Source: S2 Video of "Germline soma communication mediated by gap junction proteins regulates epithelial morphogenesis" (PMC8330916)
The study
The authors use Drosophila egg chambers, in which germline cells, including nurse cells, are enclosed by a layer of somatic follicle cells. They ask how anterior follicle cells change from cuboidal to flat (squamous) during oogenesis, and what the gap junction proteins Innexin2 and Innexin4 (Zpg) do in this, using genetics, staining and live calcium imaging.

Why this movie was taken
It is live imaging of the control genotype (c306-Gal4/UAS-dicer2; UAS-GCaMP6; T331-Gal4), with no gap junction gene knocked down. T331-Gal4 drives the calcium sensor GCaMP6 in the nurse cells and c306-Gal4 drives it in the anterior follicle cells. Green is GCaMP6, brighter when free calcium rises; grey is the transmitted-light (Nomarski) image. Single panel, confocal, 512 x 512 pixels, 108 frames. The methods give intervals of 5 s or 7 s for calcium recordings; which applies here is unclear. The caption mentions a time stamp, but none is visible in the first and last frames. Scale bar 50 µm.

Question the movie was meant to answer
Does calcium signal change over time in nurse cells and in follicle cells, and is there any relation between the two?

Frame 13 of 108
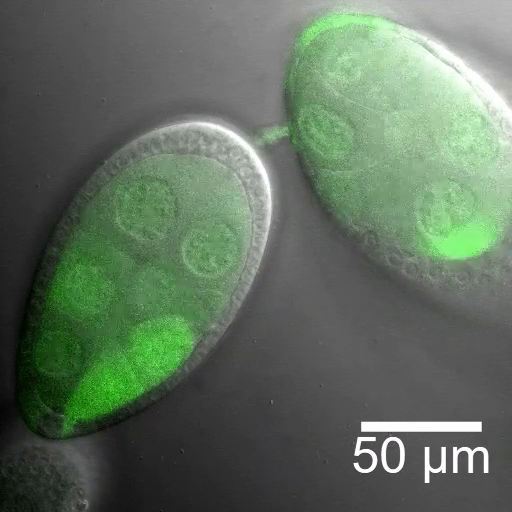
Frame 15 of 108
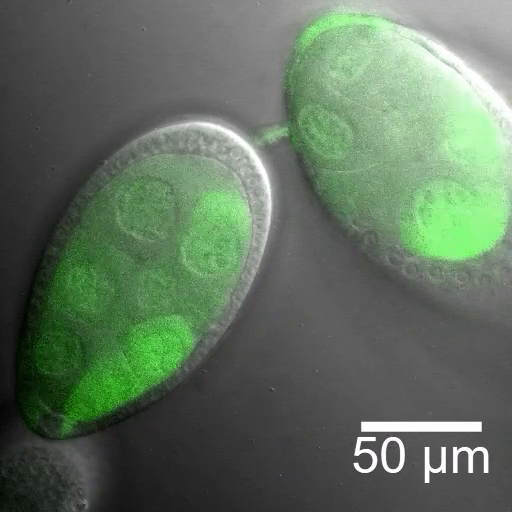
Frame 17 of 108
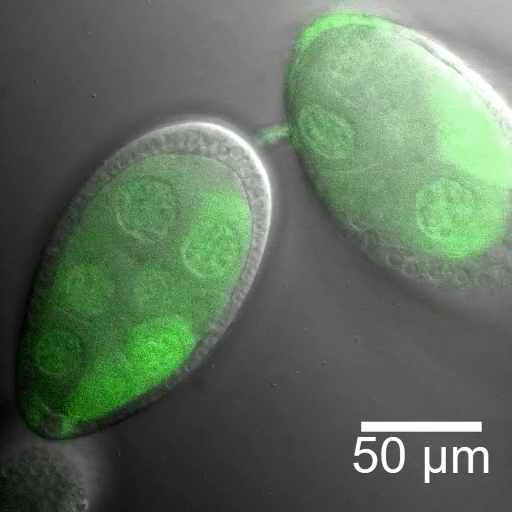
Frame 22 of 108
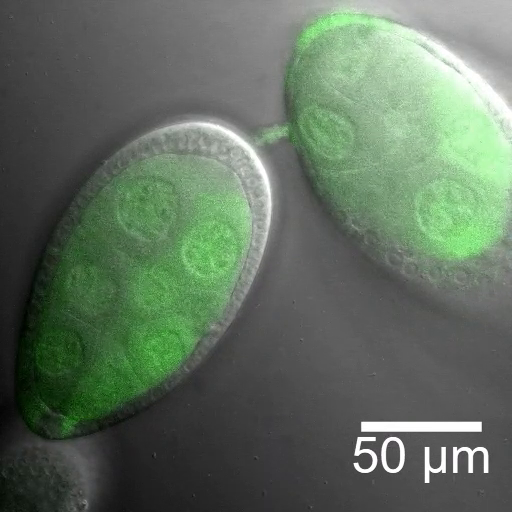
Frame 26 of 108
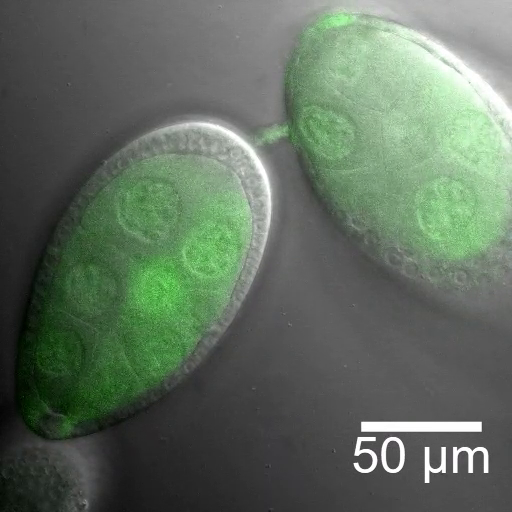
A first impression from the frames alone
The same two nurse cells fire in the same order twice with a similar lag of about two frames. Seen: A starts at 13 and B at about 15; A surges at 29-30 and B at about 32. The two episodes are about 17 frames apart (85-120 s at 5-7 s per frame). B fills to a sharp border and outshines A as A falls. Individual notes treated each pairing alone, but the repeat makes chance less likely. The lag stays similar although A's second surge is much larger and faster, which fits a triggered relay or a shared pacemaker better than passive equalisation. The sequence then stops. Inference: A and B may be ring-canal sisters, or both may follow a driver outside the plane.

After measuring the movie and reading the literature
Neighbouring nurse cells light up in order twice
In one fly egg chamber a nurse cell's two calcium flashes were each followed by a flash in the same neighbour, but by different routes and delays and with only two events, so chance cannot be excluded and a fixed relay is not shown.

Nurse cells in a fly egg chamber are sister germline cells joined by ring canals and gap junctions (PMC2631599). The first reader saw two neighbours in the older chamber, A and B, flash in order twice and suggested a relay or shared pacemaker.

The tests that would establish a relay, such as volume imaging with ring canals labelled or ablation of A, cannot be done on this file. What can be said concerns one pair in one chamber.

The order is real: 2 of 2 full A flashes (frames 13, 30) are followed by B (15, about 33), and B never precedes A within five frames. Cells move less than a pixel, and the second A flash is present before the likely keyframe jump. Looking from B weakens this: only 2 of 5 visible B rises follow A, and B is already bright at frame 1 while A is near baseline.

The lag is less constant than claimed. From first rise it is 2.0 then 2.6 frames; from cell body to cell body, 1.4 then 4.0. The route differs too. First, the signal starts at A's follicle-facing edge, crosses A, and B follows almost at once. Second, all of A's visible section rises together, its last glow retreats to the right image edge, and B fills from that edge. The second surge is faster and shorter, not larger on this display, and clipping hides true amplitudes.

Chance is not excluded. Shifting the onsets gives p=0.036 over the whole movie, 0.052 if a partial A rise at frame 60 counts, and 0.09 in the active period, uncorrected for picking this pair. Independent random times give 0.008, which speaks against chance. Repeated-pair counts are not above chance here, in S3 or in S4. In S4, two cells in separate chambers rise in order twice; in this movie no cross-chamber pair does. S5 nurse cells never flash (0 of 6), so it cannot test the order.

Fig 8A is this recording; its stamps give about 8.1 s per frame, so first-rise lags are about 16-21 s with at least 5 s error.

I favour sporadic spiking with occasional spread, direct or through an unseen cell (55%), over coincidence (35%); a fixed direct relay is about 10%. The mechanism is untested. The paper already reports sporadic nurse-cell flux and its movement between nurse cells, and pictures these cells in Fig 8A1-A2 without timing them. What remains new is a small, two-event detail.

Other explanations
1) Coincidence of independent spikers, 35%. For: circular shifts give p=0.036 (whole movie), 0.052 when the partial frame-60 rise is counted as an A event, 0.09 in the active 45 frames; all before correcting for choosing this pair after seeing it. Repeated-pair counts p=0.07 older chamber, 0.12 younger, 0.68 S3. In S4, cells in two separate chambers rise in order twice (55 then 56; about 146 then 148). Against: fully independent random times give p=0.008 over the whole movie (0.04 in 45 frames); no cross-chamber repeated pair in S2; continuity of the front in episode 1.
2) Hidden driver or third cell beyond the right edge, the favoured reading of episode 2 (part of the 55%). For: B enters from that edge, A's glow retreats there, partial rises at 67 and 70 arise there. Against: it is never seen, and episode 1 does not enter from there.
3) B has its own 16-18 frame rhythm and A is incidental (a form of 1). For: B falls begin at about 4, 22, 38. Against: three falls only, then it stops.
4) Passive equalisation from A to B, under 5%. For: germline cells are connected. Against: B fills to a sharp border and stays high while A falls; clipping weakens this.
5) Artefact, under 5%. Against: drift <1 px, sharp cell borders, cell-specific timing. Dropped frames and clipping do degrade lags.

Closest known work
Nearest: PMC8330916 (opened; the source). Same recording; reports sporadic nurse-cell flux, its movement between nurse cells, and its loss with zpgRNAi. Left as new: only that one pair repeated its order twice, with unequal lags and routes; this is a detail, not an established phenomenon.
PMC5256874 (opened, passages): periodic calcium wave starting in 1-2 follicle cells and spreading to neighbours, Inx2-dependent. Same kind of spread, in follicle cells.
PMC2631599 (opened, passages): nurse cells and oocyte joined by bridges and gap junctions; dye passes from oocyte to nurse cells. Anatomy only, no calcium imaging.
PMC4302609, PMC4400597 (search listing only): follicle bioelectric patterning; calcium wave at egg activation. Different phenomena.
Eight further searches found no paper timing calcium transients between identified nurse cells; the search covers titles and abstracts only.

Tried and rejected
Fixed two-frame lag: rejected for cell bodies (1.4 against 4.0 frames). Larger second surge: not so on display; true amplitude unknown because of clipping. Drift or keyframe artefact: rejected. Repeated-pair counts against circular shifts: not below 0.05 in either S2 chamber, S3 or S4. The single-pair shift test is 0.036-0.052 on the whole movie, uncorrected. S5 nurse cells: no rises, with follicle cells as positive control. Cross-chamber pairs: 0 in S2, 1 in S4. 5-7 s per frame: replaced by about 8.1 s. Limits: hand-placed ROIs; y2/y8 gave overlapping responses and were trimmed by hand for the null; B's second onset set to 33; bursts at 60, 67, 70 read from traces; small rises in bright neighbours may be glow. First drift script failed, rerun in a check.

